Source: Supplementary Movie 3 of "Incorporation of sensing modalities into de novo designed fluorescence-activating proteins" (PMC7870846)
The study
The authors engineer small designed proteins (mFAPs) that make the added dye DFHBI fluoresce when they bind it, and build versions meant to sense pH, calcium or protein-protein association, testing them in vitro and in cells.

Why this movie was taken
It tests one calcium sensor in living cells. Cultured cardiomyocytes derived from human induced pluripotent stem cells express EF1n_mFAP2b, targeted to the sarcoplasmic reticulum (the internal calcium store) and labelled with 3.00 µM DFHBI. The sensor is of the inverse type: in vitro it is dimmer when calcium is high and brighter when calcium is low. Single-panel widefield epifluorescence movie, pseudocoloured for normalised fluorescence from 0 (black) through blue, red and orange to 1 (white), with a colour bar at right. The slowly varying baseline of average intensity was estimated and subtracted during processing. The paper gives about 60 ms per frame for acquisition; the file repeats frames, so file frames are not all separate time points. No clock or scale bar is shown.

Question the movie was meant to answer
Does the sensor's fluorescence change over time in living cardiomyocytes, where in the field, and how does any change relate to cell movement?

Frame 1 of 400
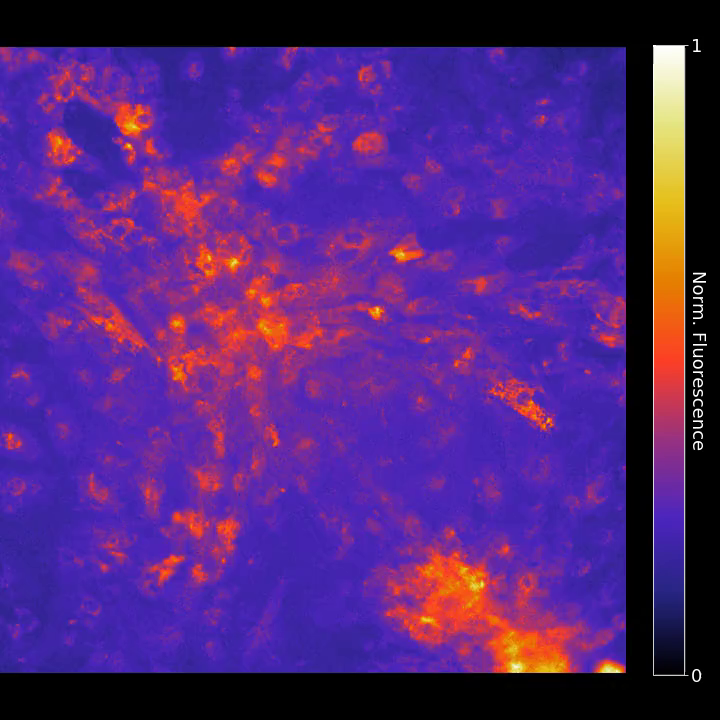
These human stem-cell-derived cardiomyocytes carry a calcium sensor in the sarcoplasmic reticulum (SR), the membrane store that drives each beat. In cardiomyocytes generally, an action potential admits a little calcium, which opens ryanodine receptors. The SR then releases its calcium, the myofilaments shorten, and the SERCA pump refills the store as the cell relaxes. Because EF1n_mFAP2b holds DFHBI in its fluorescent state best when calcium is low, emptying of the store should brighten it and refilling should dim it, provided its affinity suits the SR's high calcium. The movie tests whether such changes occur and whether they can be told apart from contraction, which also shifts bright material through the field and focus.

For now the culture gives only a starting distribution. One elongated, isolated cell carries grainy, net-like signal around a dimmer, rounded area, probably its nucleus, as expected for a sensor held in internal membranes. Other cells form faint rings or are barely above background, so sensor level probably varies from cell to cell. Dense clusters are brightest, but stacked cells and out-of-focus light in widefield could explain that as easily as low calcium. A single frame cannot reveal store filling or beat phase.

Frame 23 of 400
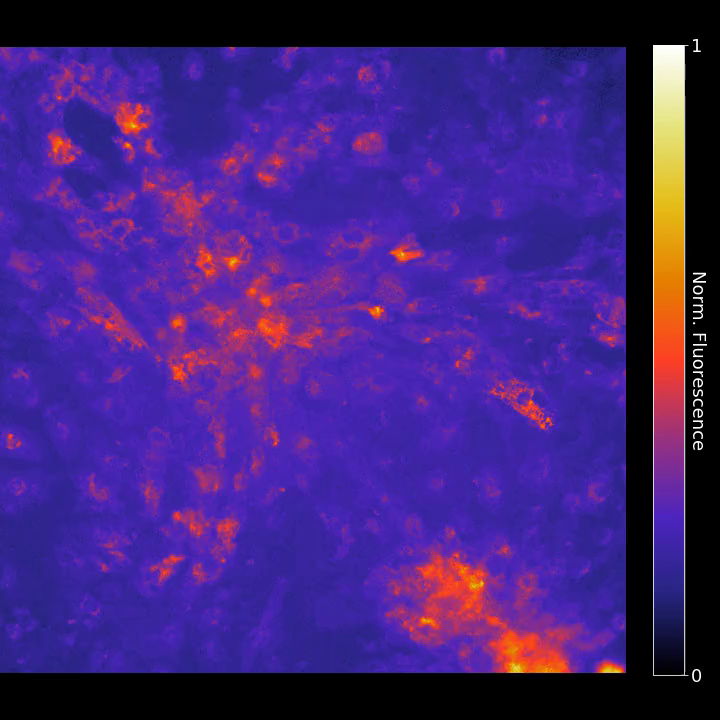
The cardiomyocytes are probably beating: their sensor signal starts bright, goes black for three frames, then rises in three pulses that begin at frames 5, 14 and 23. Nine file frames separate the onsets, about 0.5 s if each is one 60-ms exposure, which is a fast but possible rhythm for such cells. Frame 23 is the first bright frame of the third pulse, so it is not a settled level. For an inverse sensor in the SR, each brightening would mean the store emptying and each fading SERCA refilling it.

Small movements accompany the pulses. Ring-shaped cells beside the sharp-edged hole lie farther from the central cluster as a pulse begins, shift toward it within about three frames, by roughly a fiftieth of the elongated cell's visible length, and are back outward when the next begins. That is what contraction and relaxation would do. The isolated elongated cell shows no clear shortening of its own.

Dense clusters, faint cells and apparently cell-free gaps brighten and dim in the same proportion, so processing or illumination probably applies one multiplier to the whole image. The pulses may follow a calcium signal, but the picture cannot say which cells produce it.

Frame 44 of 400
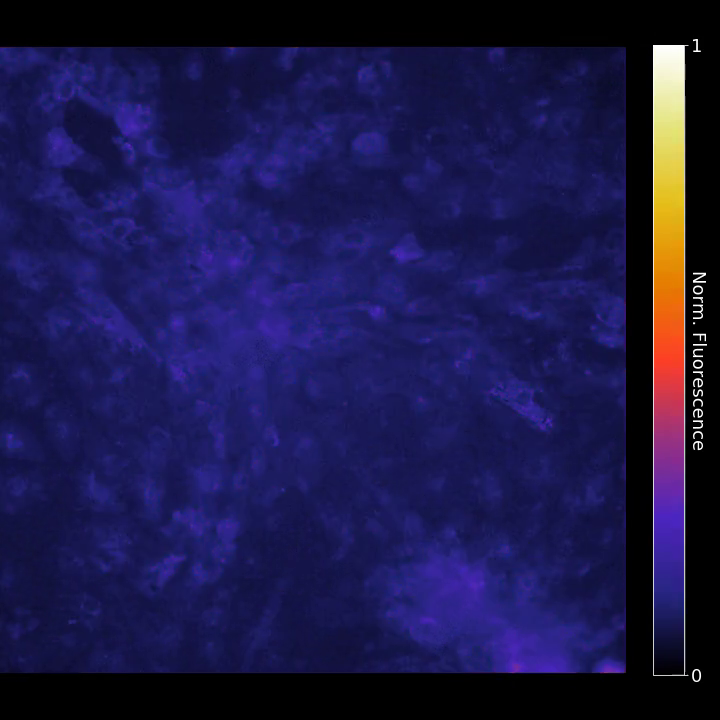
The cardiomyocytes keep what looks like a fast beat: the sensor signal fades to black by frame 29, pulses again from 31 to a peak at 33, fades to black, and pulses from 39 to a peak at 42, then is low again by 44. Onsets remain eight or nine file frames apart, about 0.5 s. If EF1n_mFAP2b follows the SR, the stores would be emptying and partly refilling at each beat.

The beat is mechanical as well as optical. The ring-shaped cells beside the sharp-edged hole lie outward at frame 40 and have moved toward the central cluster by frame 42, and they do the same, less strongly, from frame 32. The elongated cell shows no shortening of its own, so it may be carried passively or beat too weakly to resolve.

Baseline subtraction and normalisation may have stretched a small change in average fluorescence across the whole scale, so a black frame would be a low point in that average rather than a sensor with no fluorescence. The clusters, the elongated cell and the cell-poor gaps rise and fall together, with no wave spreading, and the size of the swing cannot be read as store calcium.

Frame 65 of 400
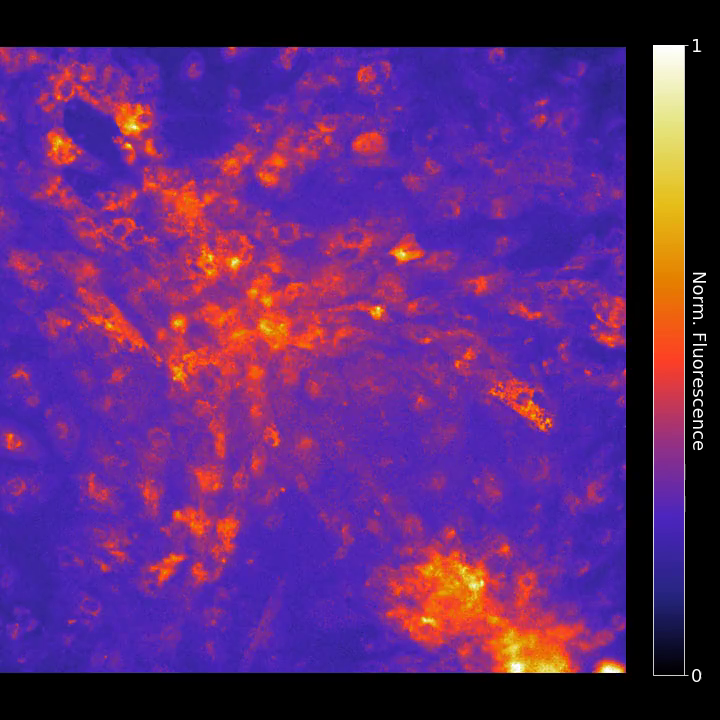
The cardiomyocytes give two more pulses, and the rest between them lengthens. One starts at frame 48 and peaks at 50; the next starts at 61, thirteen frames later (about 0.8 s), and peaks at 62 about 40% higher. Frame 65 is already on the way down from that peak. A larger pulse after a longer pause is what stores given more time to refill would produce, since more calcium is then available for the ryanodine receptors to release, but the subtracted baseline could also change the apparent height.

Contraction accompanies both. As each pulse starts, cells beside the sharp-edged hole lie outward, and within about three frames they have moved toward the central cluster. The signal is already substantial in frames 48 and 61, before most of that movement, so displacement does not cause the first rise. This order is expected if calcium release triggers shortening.

The cells also pull further apart in brightness as the signal rises. Subtracting one uniform value would preserve their differences, so the whole image is probably being scaled by the frame's average. The gaps follow for that reason, and local calcium cannot be told apart.

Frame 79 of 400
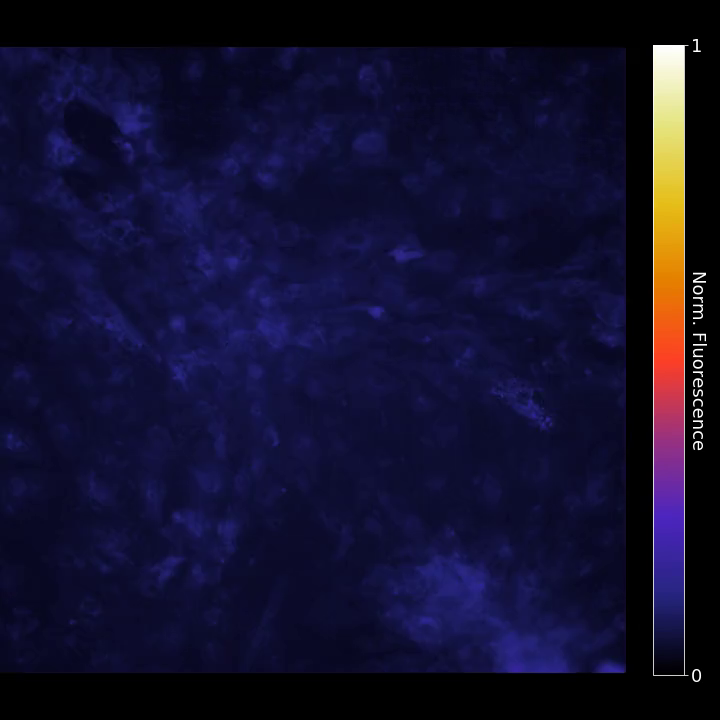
The cardiomyocytes' sensor signal finishes its decline and then starts another pulse at the very end. Counting from the peak at frame 62, the fall to black takes about eight frames, near 0.5 s, while the rise took only one or two. That asymmetry is what an inverse sensor in the SR should show, because ryanodine receptors release calcium quickly and SERCA returns it more slowly.

The cells beside the sharp-edged hole have begun to slip back outward by frame 66, consistent with relaxation as calcium returns to the store; afterwards the image is too dim to follow them.

The field is black or nearly so from 70 to 78, the longest quiet period so far. The display cannot go below zero, so black gives no measure of how full the stores are. Frame 79 comes straight after a black frame at about 5% of scale and shows every cell in its usual ranking, which looks like the beginning of a rise rather than a slow recovery. The cell-poor gaps share it in the usual proportion, so the picture still reports only one field-wide signal.

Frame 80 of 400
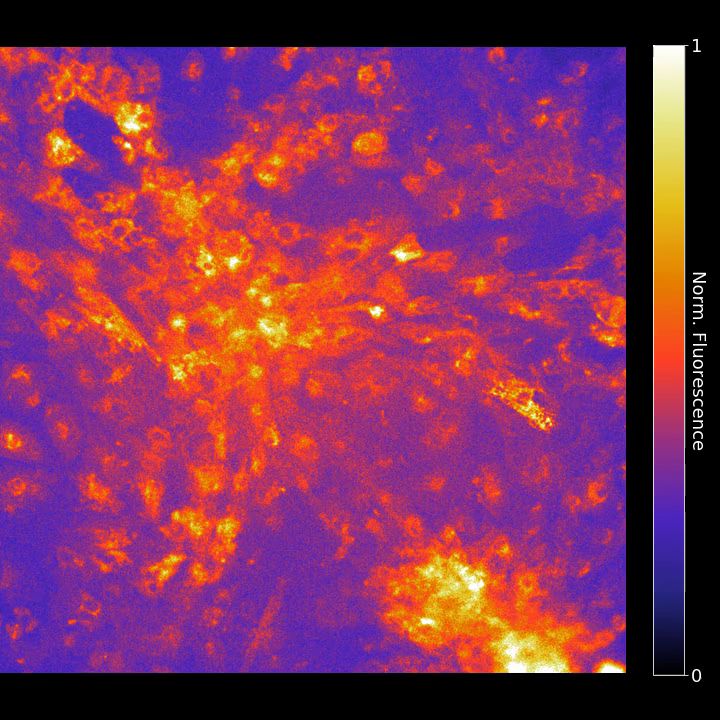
The cardiomyocytes' sensor signal jumps from nearly dark to high in one file frame, which in an inverse SR sensor would mean the store suddenly losing calcium. Together with the faint frame 79, which followed a black one, the rise spans two frames. Speed allows this: in cardiomyocytes generally, ryanodine receptors open together and release calcium within tens of milliseconds, while SERCA refills more slowly.

The cells beside the sharp-edged hole are again outward, away from the central cluster, compared with where they lay in frames 63 to 65. They have therefore relaxed during the dark interval, and the signal has climbed before they contract again. Movement cannot be what raised it. In other stem-cell-derived cardiomyocytes, contraction likewise starts only after the calcium rise has begun (PMC5754453).

The absence of a travelling wave is weak evidence against calcium, because excitation could probably cross this field within one exposure. The cell-poor gaps brighten in the same proportion as the cells, so the image is probably multiplied by one field-wide value and its true size stays unknown.

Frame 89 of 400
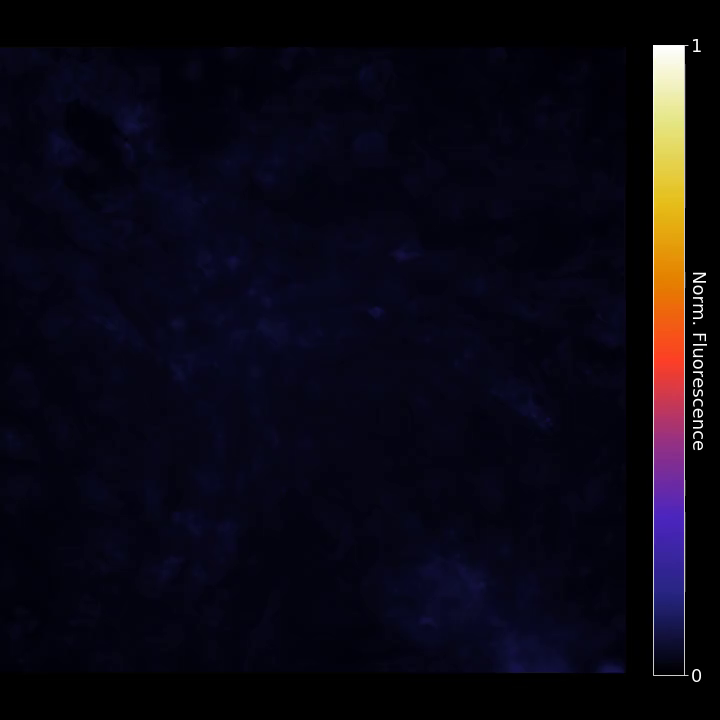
The cardiomyocytes complete one beat-like pulse. The sensor signal peaks at frame 81, then fades in steps to nearly black by 89, about 0.5 s. In an inverse SR sensor, this fast rise and slower fall is the shape expected if ryanodine receptors release calcium and SERCA then pumps it back.

The field contracts during the pulse. From their outward position at frame 80, cells beside the sharp-edged hole move toward the central cluster by about a fiftieth of the elongated cell's visible length, reaching their innermost point near frame 82; strands and the dense cluster on other sides also shift mostly inward. By 85 and 86 the cells beside the hole are moving back out, while signal remains. Shortening thus peaks about a frame after the fluorescence and begins to relax before it is gone, the order expected when calcium drives contraction. The elongated cell shifts only slightly as a whole, probably pulled by its surroundings, with no clear shortening.

The spatial evidence for calcium is no better. Cells and gaps fade in one fixed proportion, so the pulse is a field average painted over every structure. A beat-linked signal is well supported, but its source in the SR is not shown.

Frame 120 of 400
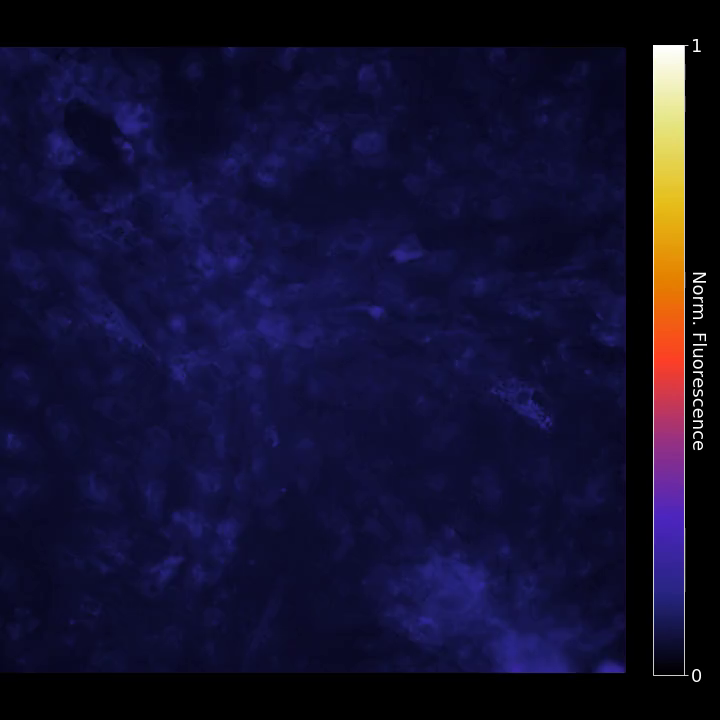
The cardiomyocytes rest for longer than before. The sensor signal is gone by frame 92 apart from flickers below 2% of scale, stays black from 98 to 119, and reappears faintly at 120. From the start of the last pulse at 79 to this return is 41 frames, about 2.5 s, against 8 or 9 frames in the early rhythm and then 13 and about 18. The beat has slowed or paused, as spontaneously active cells can do when pacemaker drive falters, although the cause is not visible.

If EF1n_mFAP2b follows the SR, the stores would be fullest in this interval. The display stops at zero, however, so black hides any slow change, including a diastolic leak through ryanodine receptors. The weak signal at 120 follows directly after a black frame, as it did at 79, so it is more likely the first part of a new rise than a gradual loss of calcium.

Each structure keeps its usual share of the brightness at 120. The sharp-edged hole is at about two-thirds of the field average, as before, so its darkness reflects the low overall level and says nothing special about the gaps.

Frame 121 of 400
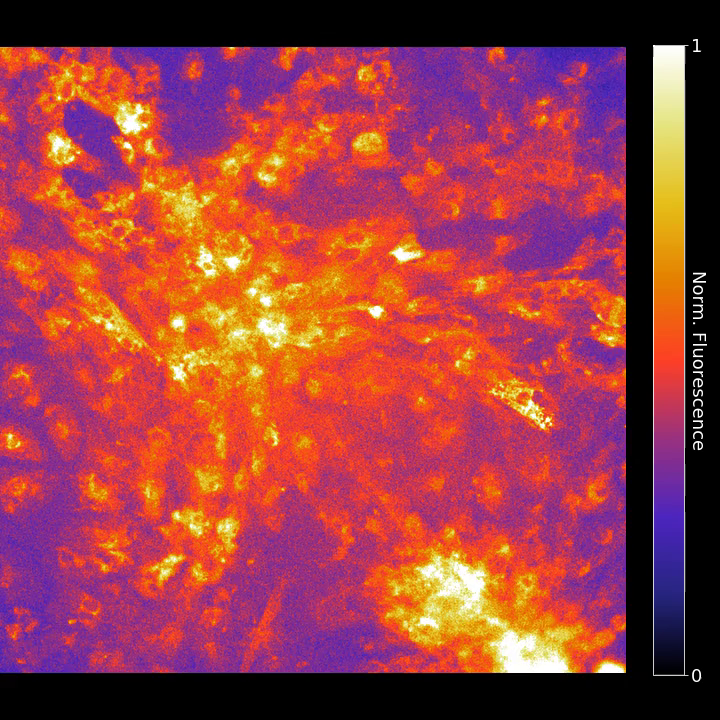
The cardiomyocytes' sensor signal jumps in one file frame from nearly dark to about half the scale on average, as at frame 80. With the black frame 119 and faint frame 120, the whole rise has taken two frames. That is what synchronous SR release through ryanodine receptors would give with an inverse sensor, and it shows that the faint signal at 120 was the start of this upstroke rather than a slow leak.

The cells beside the sharp-edged hole lie outward from the central cluster, in nearly the same relaxed position they held at the start of the pulse at frame 80. The signal therefore rises before they shorten, and displacement does not cause the jump. Contraction in other stem-cell-derived cardiomyocytes also begins after the calcium rise (PMC5754453).

The hole climbs too, to nearly a third of the scale and still two-thirds of the field average. Such a fixed ratio means the whole image is probably multiplied by one value, so the timing of the signal is informative but its distribution among cells is not.

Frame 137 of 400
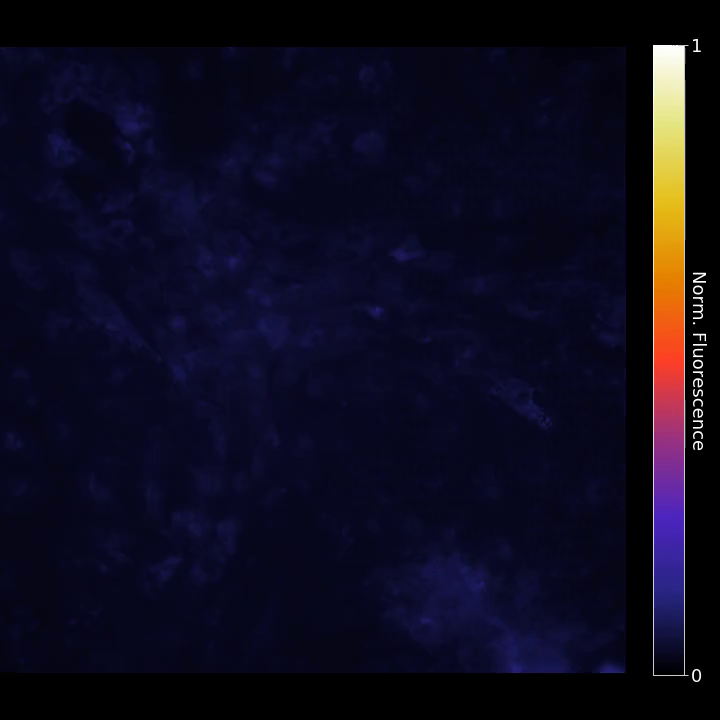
The cardiomyocytes complete the largest pulse so far. The sensor signal climbs further to a peak at frame 123, loses most of its brightness by 129 and tails off more slowly to almost black by 137, about 0.8 s after the peak. If EF1n_mFAP2b follows the SR, this is the store refilling: SERCA slows as cytosolic calcium runs down, so a decelerating fall is expected. The height and the long tail fit a bigger release after the long rest, though the baseline could contribute.

The cells contract and relax within the pulse. Those beside the sharp-edged hole move toward the central cluster from frame 121, are innermost at 124 to 125, and return to their outward position by 128 to 129, while faint signal persists. The movement therefore begins and ends inside the fluorescence change and peaks one or two frames after it. In other stem-cell-derived cardiomyocytes, contraction also starts after the calcium transient and ends before its longer tail (PMC5754453).

The elongated cell shifts very slightly without clear shortening, so it may be pulled passively. It dims in the same proportion as the clusters and the hole, so the field-wide scaling continues to hide which cells supply the signal.

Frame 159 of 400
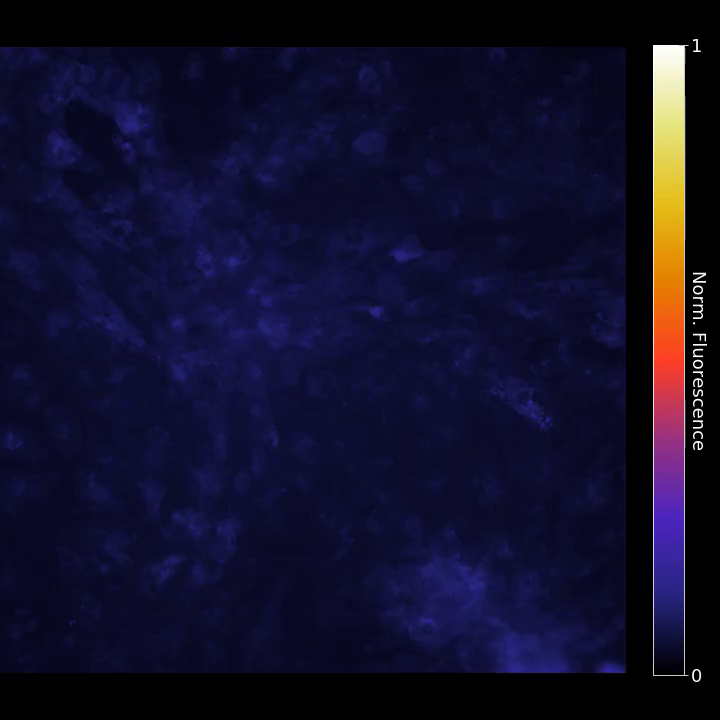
The cardiomyocytes rest again. The sensor signal drops to black at frame 141, shows only flickers near 1% at 143 and 146, stays black from 147 to 158 and returns at 159 slightly above its level at 137. For an inverse SR sensor this would be a refilled store held through a pause, followed by the first loss of calcium. The return comes straight after a black frame, as at 79 and 120, so it is probably the start of another abrupt rise rather than a slow leak.

This onset comes 39 frames after the last one, which came after 41, about 2.4 s each. The early rhythm was 8 or 9 frames and then lengthened, so these two similar intervals may be a slower rhythm the cells have settled into, but they are too few to establish regular pacing.

Subtracting a baseline that partly follows each pulse could also leave a dip afterward, and values below zero are not shown, so the darkness need not mean overfilled stores. The elongated cell and its network return in place. The image is too dim during this interval to say whether the cells move.

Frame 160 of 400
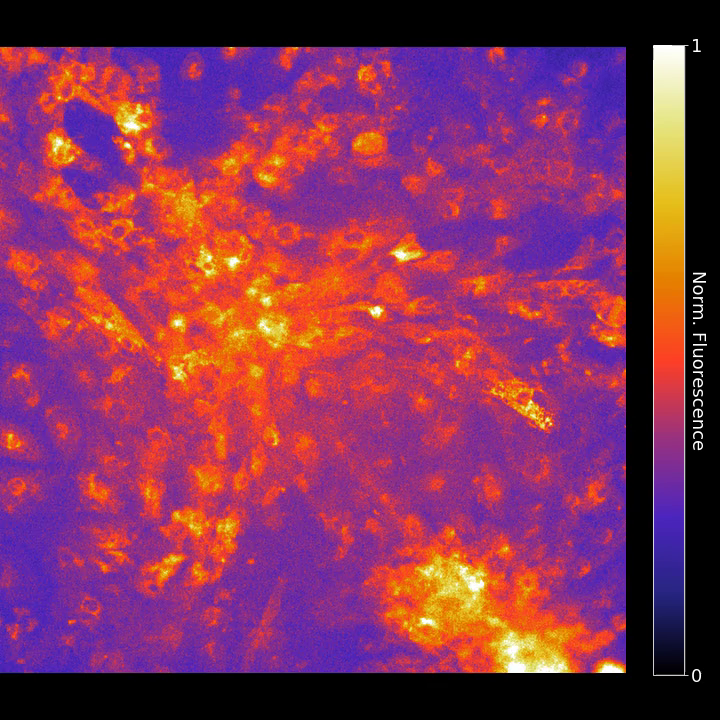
The cardiomyocytes' sensor signal makes another abrupt rise, from black at 158 through a faint frame at 159 to high at 160. The last three onsets are 41 and 39 file frames apart, but the earlier pulses, beginning at 5, 14, 23, 31, 39, 48 and 61, have the same fast-rise, slower-fall shape at spacings of 8 to 13 frames. They are better read together as one beating culture whose rhythm slowed and became uneven than as two unrelated processes. An unsteady pacemaker or intermittent conduction could cause this, and the movie cannot say which.

The cells beside the sharp-edged hole are outward from the central cluster, matching their positions at frames 80 and 121. They have relaxed since the last pulse, and again the signal rises before they shorten. A chance focus or lamp disturbance is unlikely to keep that relation with the mechanical cycle, so the pulses are probably tied to excitation.

This still does not prove calcium in the SR. The sharp-edged hole rises to about a quarter of the scale, keeping its fixed share of the field average, so the image shows when the average changes but not where.

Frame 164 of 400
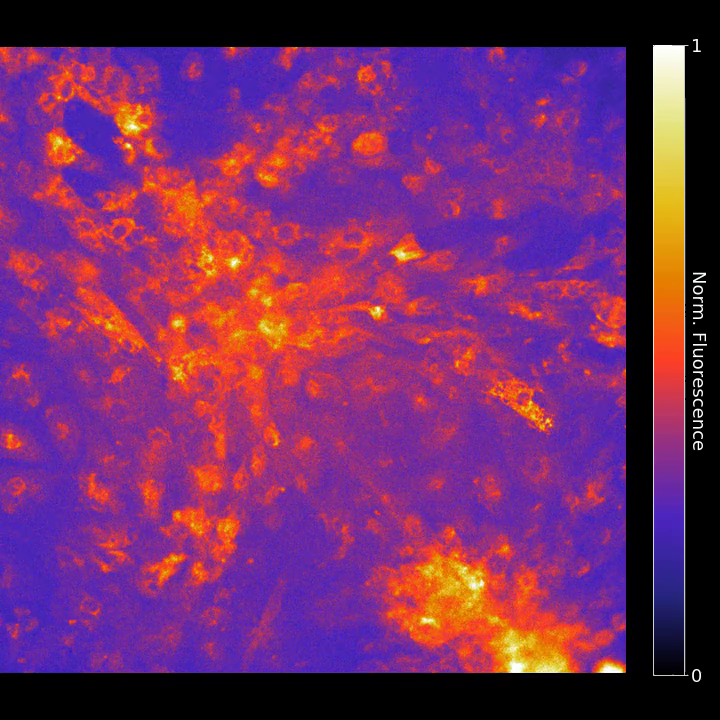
The cardiomyocytes contract as the pulse peaks. The cells beside the sharp-edged hole, outward at frame 160, move toward the central cluster by about a fiftieth of the elongated cell's visible length and are innermost at 162; by 164 they have eased slightly back. The central cluster shifts too, by less, and strands and the dense cluster on other sides also move mostly inward. Frames 160 and 162 differ little in brightness, so the movement is not an effect of changing signal.

The sensor signal climbs only slightly after the jump, peaks at 162, drops in one frame below its level at 160 and slips a little further by 164. Since it was already over 90% of its peak at 160, before most of the shortening, contraction cannot explain the rise, though it could shape the plateau by moving cells through focus. For an inverse SR sensor, the peak is the most depleted store and the decline SERCA recapturing calcium, with shortening following release as excitation-contraction coupling requires.

Ring-shaped and clustered cells keep a fixed brightness ratio, with no cell leading, as field-wide scaling would produce. The elongated cell moves only slightly as a whole, with no clear shortening.

